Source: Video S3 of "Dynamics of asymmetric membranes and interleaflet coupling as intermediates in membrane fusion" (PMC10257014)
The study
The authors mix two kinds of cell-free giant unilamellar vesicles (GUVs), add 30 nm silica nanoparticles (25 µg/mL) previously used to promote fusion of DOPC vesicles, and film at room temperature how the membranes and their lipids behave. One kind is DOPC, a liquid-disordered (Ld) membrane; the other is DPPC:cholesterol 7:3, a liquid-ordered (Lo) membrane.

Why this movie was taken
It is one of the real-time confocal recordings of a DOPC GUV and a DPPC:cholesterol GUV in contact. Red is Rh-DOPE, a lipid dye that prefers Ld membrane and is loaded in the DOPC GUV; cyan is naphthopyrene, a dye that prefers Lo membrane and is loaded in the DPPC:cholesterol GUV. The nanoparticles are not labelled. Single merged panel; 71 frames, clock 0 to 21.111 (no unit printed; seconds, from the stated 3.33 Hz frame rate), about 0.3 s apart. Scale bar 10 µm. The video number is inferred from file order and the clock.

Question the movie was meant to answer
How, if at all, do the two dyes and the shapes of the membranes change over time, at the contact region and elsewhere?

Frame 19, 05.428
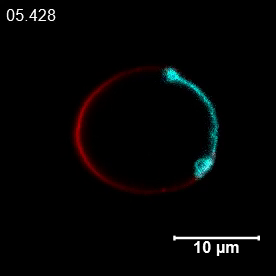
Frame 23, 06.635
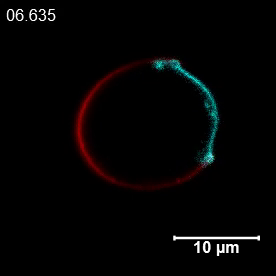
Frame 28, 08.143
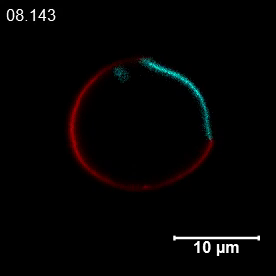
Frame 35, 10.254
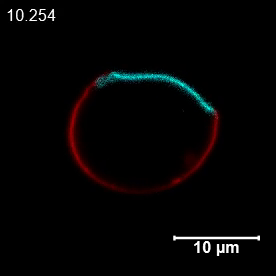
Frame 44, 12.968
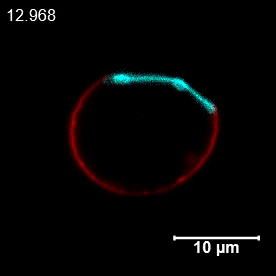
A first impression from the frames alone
Almost all the surplus membrane seems to be missing from the Lo side, and the visible bodies are too small to hold it. Seen: the Lo arc falls to about 13 µm and later about 10.5 µm, on an outline about 15 µm in mean diameter. Rough estimate, if the section crosses the cap centre: the visible Lo cap is about 125 µm² against about 350 µm² originally, while the Ld remainder of the sphere (about 600 µm²) matches the original DOPC area. The Lo deficit of about 225 µm² is close to the whole surplus expected from pooling two volumes. A closed 2 µm body holds only about 12 µm². Inference: Ld membrane, including the septum, mostly unfolds back into the wall, while Lo membrane is pushed into folds or buds, possibly all around the circular phase boundary, or is shed. This would be phase-selective membrane loss during fusion.

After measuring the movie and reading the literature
Ordered membrane patch shrinks after vesicle fusion
When a stiff, ordered lipid vesicle fuses with a fluid one, the ordered patch seen in a single optical slice is far smaller than the vesicle it came from, but membrane folded at the patch edge, mixing of lipids and rotation could explain this without any membrane being lost.

Needed tests first: deciding where the surplus membrane goes requires a z-stack, and none exists for these movies. Cap tilt, whole-boundary storage and release out of plane are therefore untested.

Fusing two spheres pools their volume and leaves membrane over. The first reader concluded that nearly all of it is missing from the liquid-ordered (Lo) side and is too much for the visible bodies, so Lo membrane may be lost selectively.

The vesicles start at 574 µm² (Ld) and 332 µm² (Lo). Their pooled volume predicts a sphere 15.28 µm across, and the outline stays at 15.1-15.4 µm. The surplus is about 172 µm², not 225. The Lo cap in section is indeed small: up to 219 µm² just after fusion and 128 at frame 27, but then 193 at frame 37 and 88 at frame 70, while Ld runs from 494 to 690. The match of Ld to its original area is passing. The cap turns during these frames, so one section cannot carry an exact budget; in this movie tilt is not excluded.

In Video S1, 1 of 3 fusions, tilt is not enough: Lo falls from 526 to about 300 µm², and a 151-degree arc on a near-sphere allows at most 400. That bound holds about 7 s after fusion, not at the first fused frame, when the outline is not round. Video S2 also ends with a small Lo cap but is confounded by hemifusion. Fig. S5 looks contrary by eye, with Lo nearly conserved.

Missing area need not be lost membrane. Bright cyan bodies sit at both ends of the arc at frame 19; a complete ring only 1.3 µm wide would hold the whole surplus. A ring was not seen, but the paper's 3D projection in Fig. 1 shows a cluster of large cyan bodies at the boundary, which most sections would miss. "Too small to hold it" is not supported.

For the later shrinkage, lipid mixing is a candidate. The authors report redistribution along tie lines, and on Fig. S2 this pair lies at the Ld end of a tie line, where little Lo should remain. Ld grows, red thins and cap cyan strengthens. Against this, S1 loses more red without matching growth, its Lo does not shrink further, and cyan on the Ld wall does not rise.

Verdict: a small Lo cap is real in section; the budget is overstated and selective loss is not supported. Storage, mixing and rotation suffice but are not separated. The paper shows bodies and reports mixing; only the per-phase area estimate is added.

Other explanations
A. Tilt or rotation (a contributor; about 20% as the sole cause in Video S3). For: the cap turns from right to top in frames 19-37, and the Lo estimate falls, regrows and falls. An unreduced 332 µm² cap would need about 80 degrees of tilt; this is extreme but not excluded. Against: tilt cannot restore 526 µm² in S1.
B. Permanent phase-selective shedding of Lo membrane (about 10%). For: small cyan bodies leave the arc and are seen in the lumen or on the Ld wall. Against: no stream of released vesicles is seen, boundary bodies persist to the end of S1, and the Lo estimate regrows in frames 30-37. Not tested: out-of-plane release.
C. Mixing alone (about 5% for the first drop; about 45% as main cause of the late shrinkage). Against for the first drop: it takes at most one 0.3 s frame, too fast for diffusion over micrometres (general knowledge). Against for the late part: S1, as listed above.
D. Imaging artefact in the arc (about 2%). Saturation is negligible, the outline agrees with volume pooling, and orientation-dependent brightness changes intensity, not arc length.
E. No rule about which phase supplies surplus. Fig. S5's 1.5 s image shows an Lo arc of nearly half the outline with no body in section; by eye Lo is nearly conserved and Ld reduced. In Video S3 itself, Ld is also 55-80 µm² short in frames 19-22.

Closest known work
Nearest: PMC10257014 (source, opened). Same vesicles; shows Lo bodies at the boundary and reports tie-line redistribution. Left as new: only the before/after area estimate for each phase.
PMC8252472 (opened, passages only): fuses lo and ld GUVs into phase-separated GUVs and treats the phases as spherical caps of constant total area, with excess area going into line-tension-driven deformation. Its passages describe no phase bias in where fusion surplus goes.
Not opened, openings seen only: PMC9862188 and PMC10784401 (theory of two-phase vesicle shapes) and PMC4081812 (electrofused GUVs take a budding shape).
The search was limited to open-access titles and abstracts.

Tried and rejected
First Lo circle fit was wrong, probably from lettering left in the mask, and was replaced by a robust fit. First run on Video S2 failed on dim cyan, redone. Total cyan in the section is not conserved (188k to 80k to 148k), so it was rejected as a mass measure. Red loss as proof of Ld dilution was rejected, because S1 shows a larger loss with little area growth. My earlier wording that S1 proves an instant loss at any tilt was dropped: the bound holds at frame 81, not at frame 57. Fig. S5 areas are eye readings.

